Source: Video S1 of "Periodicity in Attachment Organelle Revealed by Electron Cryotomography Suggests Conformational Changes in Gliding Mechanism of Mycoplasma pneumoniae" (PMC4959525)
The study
The authors use electron cryotomography, immuno-electron microscopy and negative staining to examine the attachment organelle, a protrusion at one cell pole that this small pathogenic bacterium uses for adhesion and gliding motility. They compare wild-type cells with a mutant lacking the surface protein P1 adhesin.

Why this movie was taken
It accompanies the introduction, as a light-microscopy view of the living bacteria before the structural work. It is a single-panel, greyscale phase-contrast movie with no fluorescent marker; cells appear dark on a lighter background. The strain is not stated for this movie (wild-type M129 is the likely one), nor is the surface or medium. The caption calls it real-time; no clock or scale bar is visible in the frames seen, and the frame interval is not stated. The image height is 32 µm (480 pixels, about 0.067 µm per pixel); a cell body is about 2 µm long.

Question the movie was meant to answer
How do individual cells behave on the surface over time, including any change in position, speed or orientation relative to cell shape?

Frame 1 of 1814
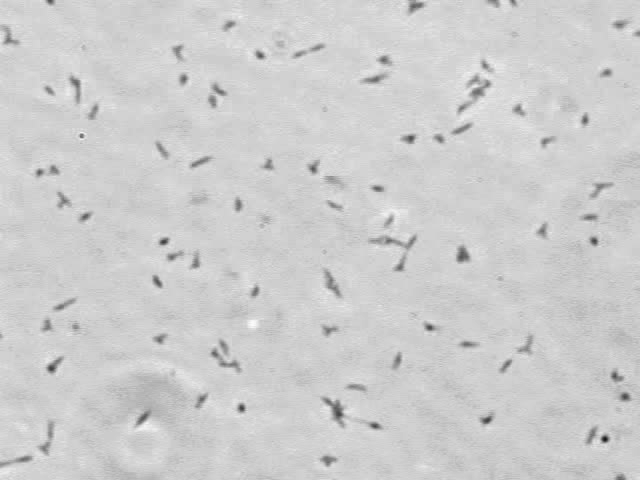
These are cells of *Mycoplasma pneumoniae*, a wall-less bacterium with no flagella or pili, held in shape by its membrane and an internal cytoskeleton. From other work, one pole carries the attachment organelle, a protrusion built around a protein core and studded with P1 adhesin complexes. Each complex pairs P1 with P40/P90, and it is P40/P90 that holds the binding site for sialylated oligosaccharides (PMC7560827), found on airway epithelium in the host or on adsorbed glycoproteins on glass. Repeated binding and release, probably powered by ATP hydrolysis, is thought to pull the cell along with the organelle in front. The movie asks whether each cell's travel follows its own long axis.

At the start, the population is mostly settled on the surface: dozens of cells are in sharp focus in one plane, as expected of adherent bacteria, while a few blurred ones probably lie above it or are held loosely. Many are slender single cells about 2 µm long with a tapered end, but phase contrast cannot show which end bears the organelle. Y-shaped and branched forms may be dividing cells or neighbours touching, and some cells sit in small clumps, one joined to a neighbour by a thin strand. The long axes point in all directions, so no flow is visibly aligning the cells. One frame cannot show which are gliding.

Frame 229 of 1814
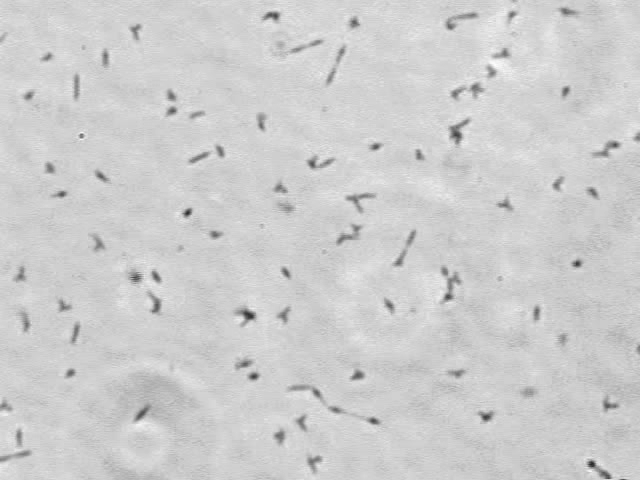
Most cells are now gliding while attached, as expected if each is pulled by its own organelle. At least four in five tracked cells move, at a strikingly uniform pace near 0.015 µm per frame, while the rest stay put. Neighbours head in different directions, so flow cannot explain it, and the fixed cells shift together by only about 0.3 µm, a small stage drift. Slender cells keep their long axis close to their path, and many paths curve, clockwise in some cells and counterclockwise in others. A Y-shaped cell at lower right runs a full counterclockwise loop just over 1 µm across and ends where it began. Traction is thus probably off-centre at each leading pole, although the organelle itself cannot be seen.

One slender, curved cell slides almost 4 µm lengthwise, then nearly stops as it meets a tethered chain, and a compact cell leaves the cluster beside that chain. At least some branched outlines are touching cells. Near the top, however, a bent two-armed form straightens by about frame 180 into a waisted rod some 2.7 µm long, then holds still, as if its ends pull opposite ways. A long two-lobed cell also remains in place; it may be dividing, with both ends anchored, or simply stuck or paused.

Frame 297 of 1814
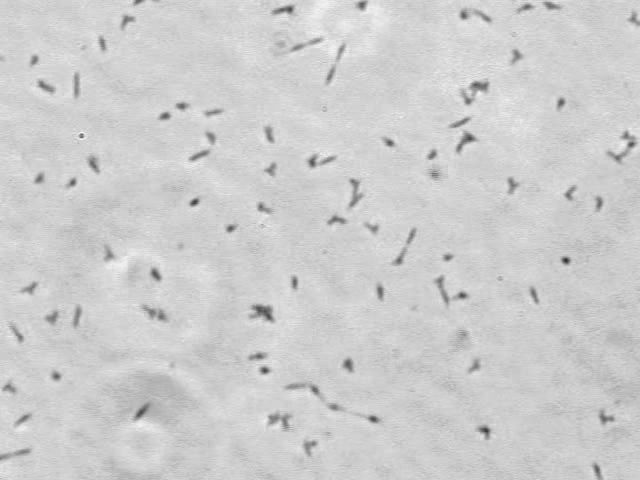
The gliding cells are now making and breaking contacts, and their steering is visible. A solitary cell near the middle of the field advances steadily about 1 µm, roughly along its own axis, while that axis turns toward the new heading. Another above and to its left does the same in a different direction. This fits a cell body following a leading organelle, probably turning as P1 grips to one side, though the leading pole cannot be identified.

A touching pair separates into two cells about 2 µm apart, and a three-armed group opens into a zigzag, strengthening the view that some branched outlines are only contacts. Conversely, a Y-shaped cell and a compact clump converge and join, so cell-to-cell contact seems reversible.

Attachment itself varies: one cell comes into focus near the surface, while another near an upper cluster sharpens, then blurs, probably as it lifts away. The two-lobed cell and the tethered chain stay put, with no sign of separation.

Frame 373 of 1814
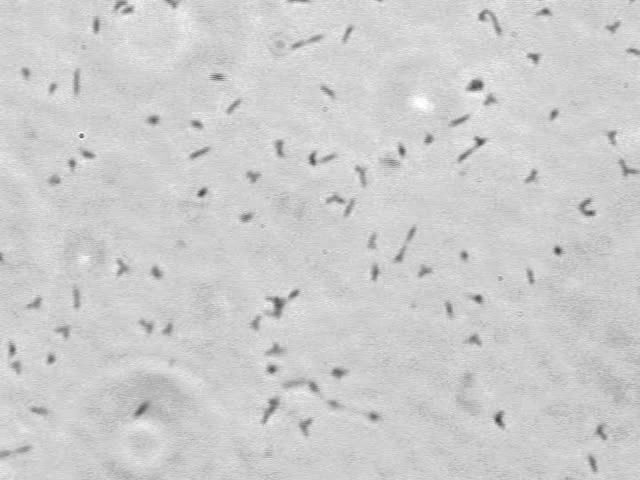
Gliding is now pulling joined forms apart in opposite directions. Near the top, the waisted rod, which had straightened and then held still, parts at about frame 300 into two short cells. Both start gliding at once, and they end about 4 µm apart. Below the two-lobed cell, a branched pair likewise separates, its partners heading opposite ways. Each partner evidently produces its own traction. In other work, *M. pneumoniae* stops gliding while a second organelle forms beside the first, and renewed gliding of the old one then carries the new one to the opposite pole (PMC2759538). A bent form that straightens, waits and parts fits the end of such a division, but two cells in end-to-end contact would look much the same.

Other contacts remain temporary: cells in the central zigzag join a neighbour into one curved chain, then break apart, and two cells at the right meet to form a C. The large clump releases a cell as another arrives.

One Y-shaped form glides over 1 µm with its arms intact, so not every branched form is a passing contact; this one may be a dividing cell. The two-lobed cell and the tethered chain still hold fast.

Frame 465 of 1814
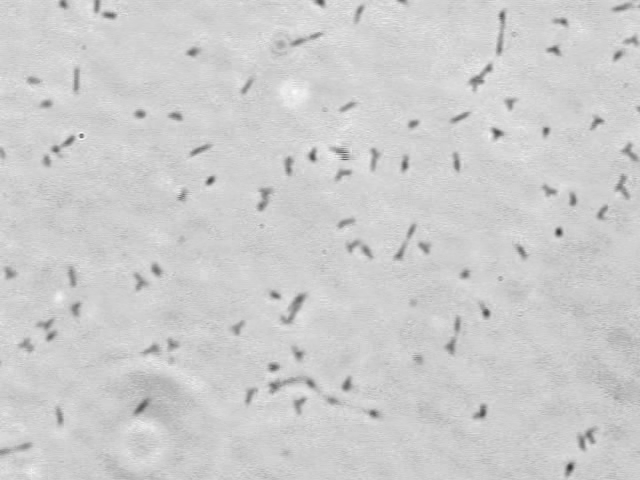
Opposing pulls now unbend and stretch joined forms, showing how pliable these wall-less cells are. Near the upper right, a hook-shaped form straightens into a thin strand with thick ends, its ends going from under 2 µm to almost 3 µm apart. Both ends move relative to fixed neighbours, each by a little over 1 µm, so neither is simply an anchor and each probably has its own traction; it could be a dividing cell or two cells in contact. The dark clump below it also opens out into a chain.

Contacts keep turning over. The C at the right opens into a V, then separates, confirming two cells. The central branched cell and its rod part in opposite directions, while two cells left of the two-lobed form converge.

One slender cell above the centre advances over 1 µm while its axis swings by roughly 60°, so steering continues. A bright out-of-focus particle drifts about 8 µm sideways without the cells following, further evidence against flow carrying them. The two-lobed cell still has not separated.

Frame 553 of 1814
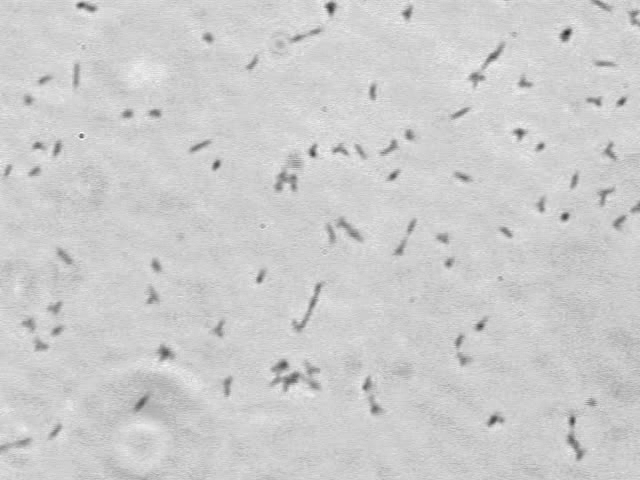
Attachment in this population is dynamic even in the groups that looked most fixed. The tethered chain loses its thin strand at about frame 485. The cell at the far end stays put and keeps a short tail, which swings round to meet a neighbour that glides in, so the strand probably snapped rather than slid off. The rest of the chain, about 4 µm long, barely recoils; it packs into a cluster about 3.5 µm across as single cells join it.

The cluster above it does the reverse. Its parts, side by side at first, slide steadily into a thin, hooked form whose ends move outward in both directions, from just over 2 to about 3.4 µm apart, probably one cell gliding past its partner. At upper right, the stretched hook form parts at its thin waist at about frame 500: its upper half glides away upward, while its lower half swings down onto the clump and joins it. Stretching has again ended in separation, with each half then moving on its own traction.

In the zigzag, a rod turns, touches its neighbour and parts again. The two-lobed cell and several straight rods remain still, perhaps stuck or in a pause.

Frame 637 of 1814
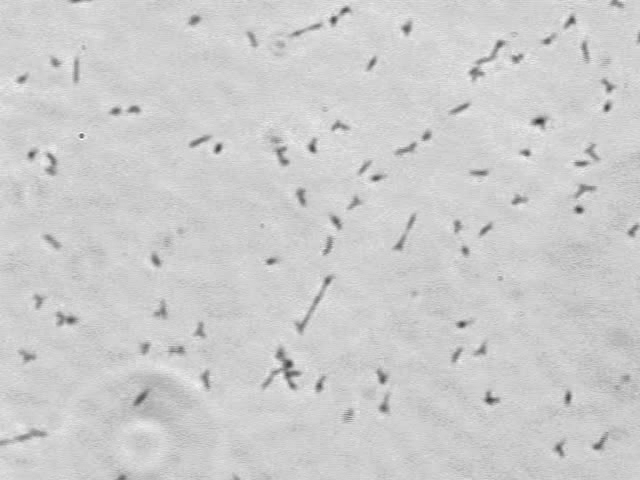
Gliding now tips the groups toward dispersal, and one form is being drawn out from both ends. The hooked form above the former chain straightens into a thin strand, growing from just over 3 to about 4 µm. Relative to fixed neighbours, its upper end advances about 0.6 µm and its lower end about 0.3 µm the other way, so probably both poles pull, the upper one more effectively. It could be a dividing cell or two cells end to end.

Elsewhere, the lower-right chain breaks into three cells that travel apart, the star-shaped clump at lower left opens into two parts, and two larger clusters each release a cell. The central joined pair parts into a Y-shaped cell and a short one, which then nears the neighbouring rod end to end, so contacts still form too.

At upper left, two cells glide the same way along their long axes, but the rear one covers about 1.4 µm to the leader's 0.8, suggesting each cell sets its own speed. The two-lobed cell has still not separated.

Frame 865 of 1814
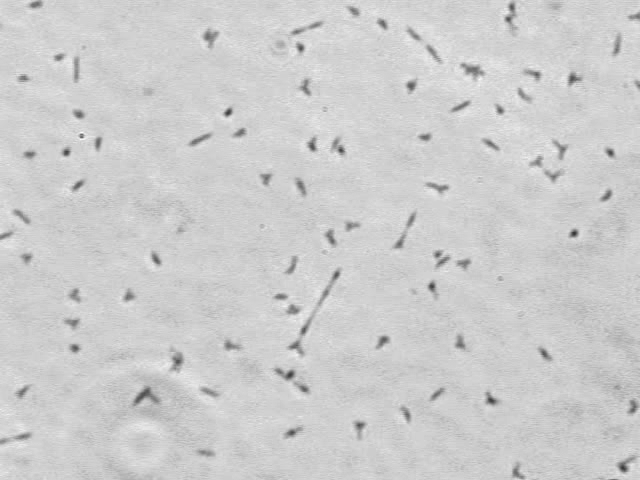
The strand below the centre is still being drawn out from both ends, but its extension is slowing. Its upper end advances about 0.6 µm and its lower end about 0.4 µm the other way, lengthening it from about 4 to 4.6 µm, mostly in the first half of the interval. Membrane and cytoskeletal tension may now nearly balance traction at the two poles, or they may simply have paused. The strand holds without breaking, so a dividing cell or an end-to-end pair both remain possible.

The cluster below keeps dispersing. One cell glides almost 3 µm up beside the strand, and another late in the interval detaches and meets its lower end, leaving about three cells.

Contact does not stop traction: right of centre, two cells meet side by side, slide into an end-to-end chain, then part. At lower left, a gliding cell meets a stationary rod and forms a V, another branched outline made by contact. The two-lobed cell and several rods remain fixed among these moving neighbours.

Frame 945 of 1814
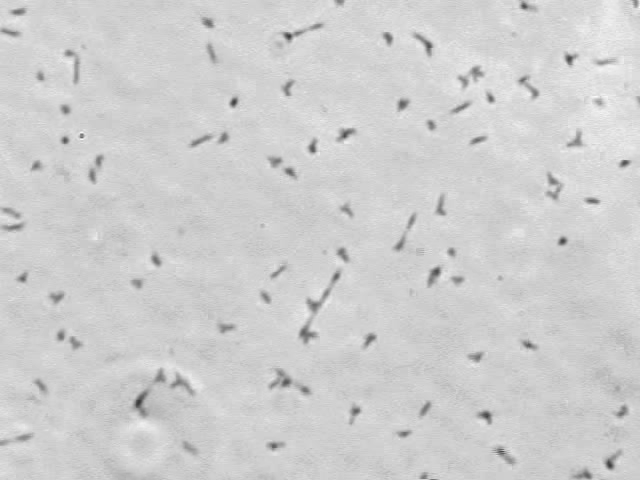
The strand has now almost stopped lengthening. Its upper pole stays in place throughout, and the length gains no more than about 0.1 µm, holding near 4.6 µm. The strand neither breaks nor springs back, so both ends are probably still gripping, with traction balanced by tension or switched off in a pause. Gliding neighbours arrive meanwhile: a short cell meets its side, and the cell at its lower end shifts up against it.

Elsewhere the balance swings from dispersal toward contact. Below the two-lobed cell, two cells meet end to end, then draw into one compact body. Near the top, an end-to-end pair slides together, shortening from about 3.3 to 2 µm. Short cells reach the ends of two stationary rods. Of three neighbouring Y-shaped forms at the right, one glides off while two close into a ring.

Above the two-lobed cell, a forked cell curves through about 80° as it glides over 1 µm, its forked end leading and its tail following, again fitting traction from the front. The two-lobed cell remains fixed.

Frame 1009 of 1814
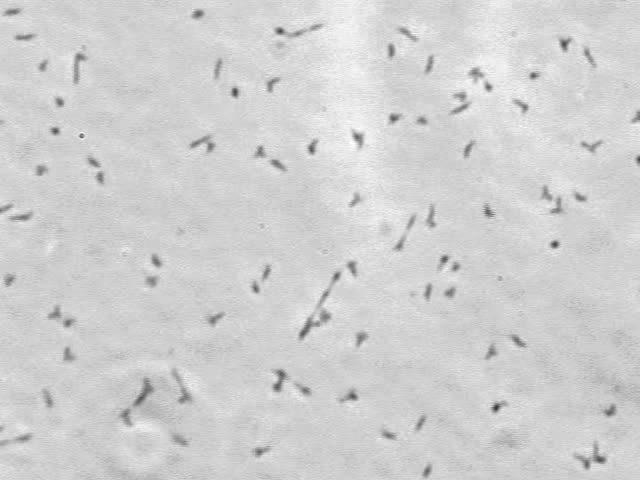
The balance swings back toward separation, and one recent merger proves to have been only contact. Below the two-lobed cell, the compact body divides early into two cells that glide apart along their shared line to about 2 µm, so neither had lost its own traction. The ring at the right also opens into two cells, and a hooked pair above it parts.

The strand's length is still about 4.6–4.8 µm, extending its stall. A short cell against its side appears to cross the shaft and emerge on the other side without shifting it. Perhaps the shaft is held mainly at its ends, letting the cell slip over or under.

Two cells swing their axes by roughly 80–90° within about 1 µm of travel. They glide as fast as their neighbours but on tight arcs, with the body turning along the path. Near the right side, a blurred cell sharpens late, probably reaching the surface, while another at lower right blurs away. The two-lobed cell remains fixed.

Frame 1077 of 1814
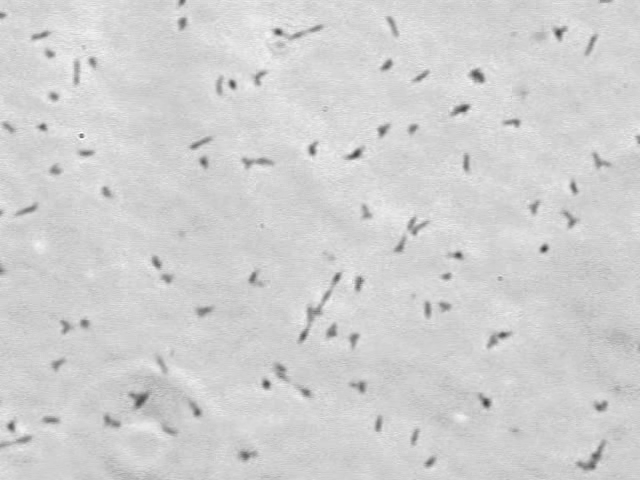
The cells are still trading contacts, and one long form shows two ends pulling independently. At lower left, a form that folds and then straightens separates early into a slender cell and a forked one, which keep moving apart to nearly 4 µm, so each evidently has its own traction. As before, this could be the end of division or release of a contact.

Below the strand, the dark clump sheds a compact cell early, leaving two bodies about 2 µm apart and joined by a thin waist, with a neighbour beside one end. A short cell also leaves the stationary rod at upper left. Conversely, near the centre, a rod swings into line with a forked cell, making a straight chain, and two pairs at upper right close into compact bodies.

Just above the two-lobed cell, a forked cell glides about 1 µm around a tight curve, turning steadily through a large angle as it goes. It swings against the two-lobed cell's upper end without shifting it, so that cell's anchorage resists contact. The strand stays near 4.8 µm, with a cell again straddling its shaft.

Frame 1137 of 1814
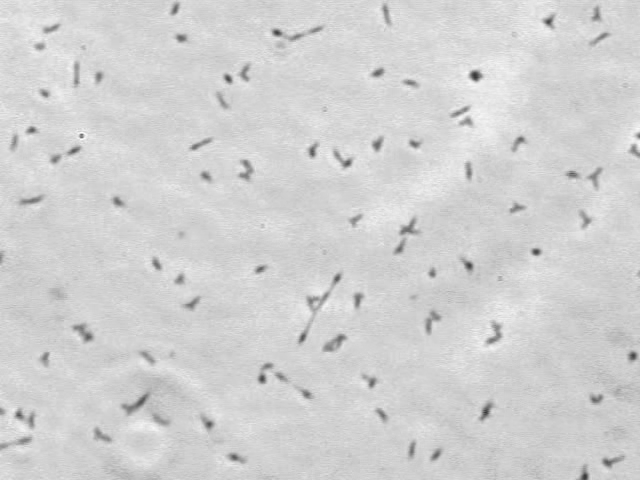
The cells glide as fast as before, and their steering now mainly folds and rearranges contacts. Near the centre, the straight chain made by the rod and forked cell bends at its joint and folds into a compact form, shrinking from about 2 to 1.3 µm. The joint therefore acts as a flexible hinge, probably because each partner keeps steering on its own traction. At the right, a pair draws into a dark body, then reopens as a zigzag, while two cells below the strand converge into a ring.

Single cells also run tight arcs. A short cell at the right turns by roughly 90–100° along nearly 1 µm of path, ending beside a Y-shaped cell that itself shifts about 1 µm with its arms intact.

The forked cell lies alongside the two-lobed cell's upper end, then opens across it into an X without shifting it. The strand has crept to nearly 5 µm, and the cell straddling it moves mostly to one side without visibly displacing the shaft, supporting slippage over or under it.

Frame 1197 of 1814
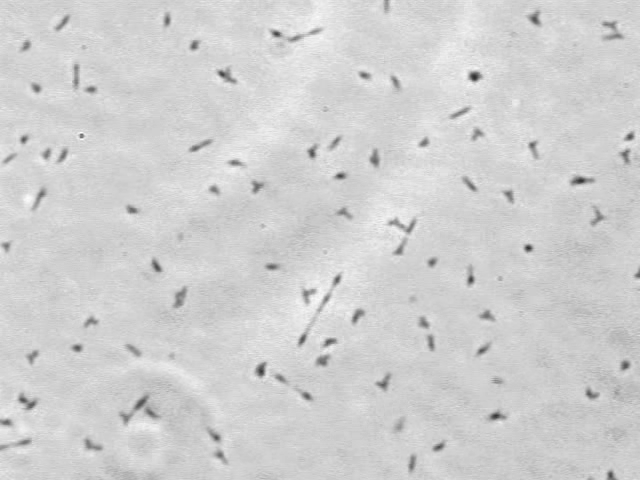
Separation dominates this interval, and the release at the strand is informative. The cell straddling its shaft moves off to one side and late on comes free. The shaft stays straight and about 5 µm long, so that cell was not what held the strand, and its ends probably carry the load. The forked cell likewise slides off its X crossing until one arm touches the two-lobed cell's waist; that cell still does not move.

Several joined forms open into independently moving cells: the zigzags at the right and left of centre and the V above the two-lobed cell each part to just over 2 µm, and the ring below the strand also opens. After leaving the V, its rod swings by roughly 80°, so steering continues once contact is lost. Two pairs elsewhere still converge into compact bodies.

Attachment can also fail outright: a rod near the upper-left cluster blurs progressively and disappears, probably lifting off as its adhesins lose their grip.

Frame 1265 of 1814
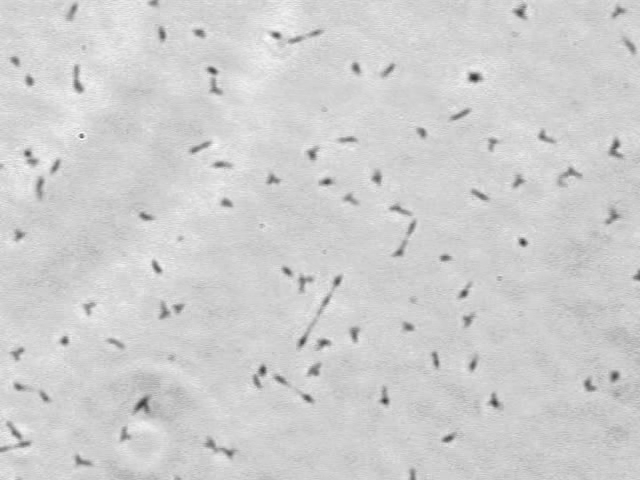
Independent traction keeps opening groups, so separation still outweighs new contacts. Two side-by-side cells at the upper right part to more than 2 µm, while an end-to-end pair right of the strand moves steadily from about 1.5 to 3 µm apart. The dark body at the right reopens into a branched arch, so its compaction was also temporary. Near the upper left, a compact pair swivels and stretches into a short cell and a Y-shaped partner, again acting like a hinge.

Heading still follows the body axis, along paths of different curvature. A slender rod at lower left glides over 1 µm almost straight along its axis, while the rod above the centre runs a clockwise arc of about 1 µm, its axis swinging by roughly 50° to nearly level as it goes. A Y-shaped cell near it moves about as far while turning, its arms intact.

Some contacts still form: a short cell meets the lower end of the upper-left stationary rod and makes an L. The forked cell slips from the two-lobed cell's waist to its upper end, without shifting it. The strand stays stalled near 5 µm, so its ends probably still hold.

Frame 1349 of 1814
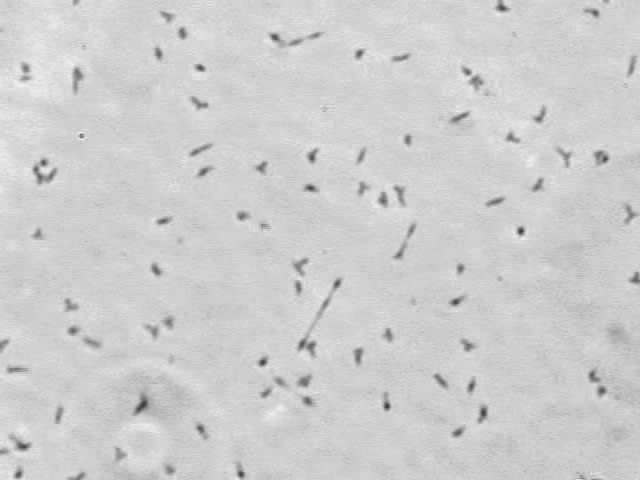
Gliding cells use their neighbours as temporary contacts without being captured by them. At upper left, the short cell at the foot of the stationary rod creeps almost 1 µm up its side, turning the L into a flag shape while the rod stays put. Its traction is probably on the surface, since the rod shows no recoil. The forked cell finally leaves the two-lobed cell, turning upright and ending over 1 µm away; that cell is still unmoved.

Opposing traction also parts two joined forms at lower left, one through a thin waist. Their partners move steadily from under 2 µm to about 4 µm apart, so either could be late division or a broken contact. Yet at far left, four cells converge, first crowding together, then opening into a ring.

Steering can be sustained: the rod above the centre continues clockwise through roughly 115° along about 1.4 µm of curved path, so it is running around a circle rather than pivoting, as a persistently biased leading pole might produce. The strand remains near 5 µm, although a short cell has reached its lower end.

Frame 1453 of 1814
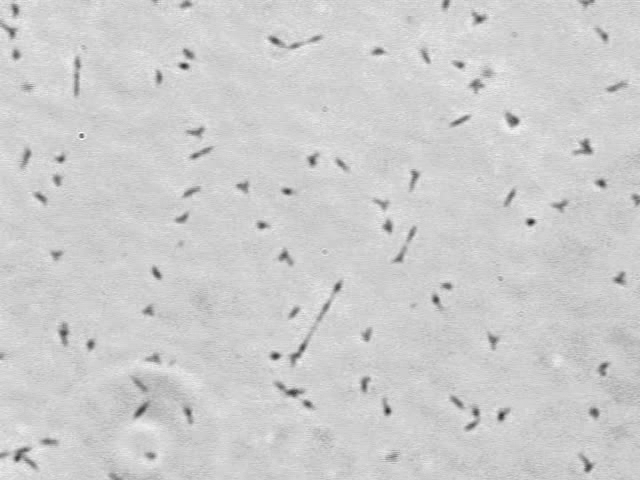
Gliding on the surface continues, and cells keep turning in their own sense. The rod above the centre, the same one as before, swings another 110° or so clockwise along about 1.8 µm of path while ending only 1.3 µm from where it began. Another right of the strand turns by roughly 90°, dark body ahead and thin tail behind, as a steadily biased leading pole might produce.

The strand's lower anchorage passes a further test: the short cell there slides around the end to its other side, yet the strand stays near 5 µm and does not recoil. The short cell at the upper-left rod now reaches the rod's top and lines up end to end with it, while the rod's foot stays put.

Partners are also exchanged. The far-left ring opens into four separate cells, and the V at lower left parts. At the right, a compact clump sheds a short cell while its remainder joins a Y-shaped neighbour; nearby, two cells close from about 2.4 µm into one compact body. The two-lobed cell remains fixed.

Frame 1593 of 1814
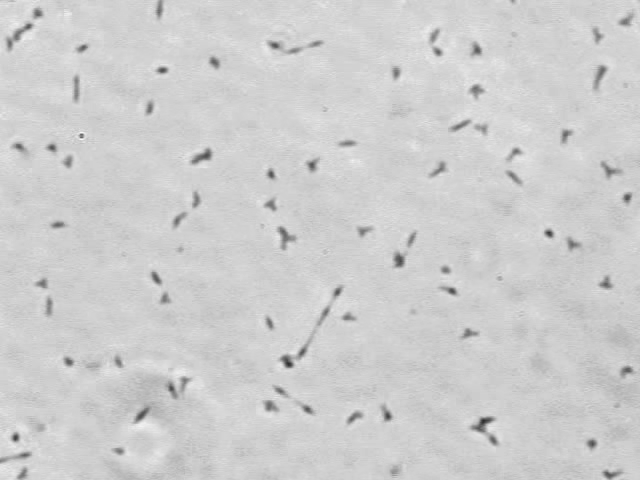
Sustained steering continues in both senses. The rod above the centre swings another 130° or so clockwise, and one near the right edge turns over 100° clockwise before a neighbour meets it; a third, right of centre, turns about 70–80° counterclockwise. Each follows an arc of roughly 1.5 to 2 µm at the usual pace. A single handedness shared by all cells is therefore ruled out; traction is probably biased to one side of each leading pole.

Earlier mergers reverse again. The compact body at the right opens early into two forked cells, which part to nearly 3 µm. The adjacent clump likewise splits into two, and the short cell leaves the upper-left rod. Elsewhere, cells at lower right gather into a zigzag.

At the strand's lower end, two cells draw into one dark body, yet the strand stays near 5 µm. Just below, a branched cell that had covered the waisted pair slides off, exposing its thin waist again in a form about 3 µm long whose ends have barely moved. The two-lobed cell also holds as a neighbour joins its lower end.

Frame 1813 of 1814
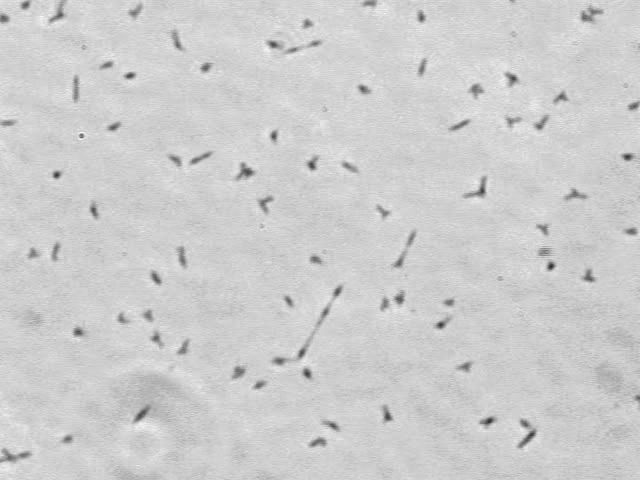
A waisted form now completes its separation, and its two ends drive it. Just below the strand, the form stays joined with about 2 µm between its bodies, as it has for hundreds of frames. About a third of the way through, the link gives way, and both halves at once set off in opposite directions, one at nearly the usual gliding pace and one slower, to more than 5 µm apart. Either the link had been balancing two active pulls, or gliding resumed as it parted. This fits daughters driven apart by their own organelles, although two cells in end-to-end contact remain possible.

The strand above stays near 5 µm even as the dark body at its lower end opens into two cells. The two-lobed cell is also unmoved as its neighbour glides away below, so both still look anchored.

The rod above the centre keeps circling: it covers about 3.4 µm of path and turns over 200° clockwise, yet ends 1.6 µm from its start. Right of centre, a rod swings about 130° counterclockwise and closes on an advancing forked cell to make an L, another branch formed by contact. Through to the end, then, cells glide at a similar pace along their own curves, while contact, paused traction or anchorage determines which stay together.

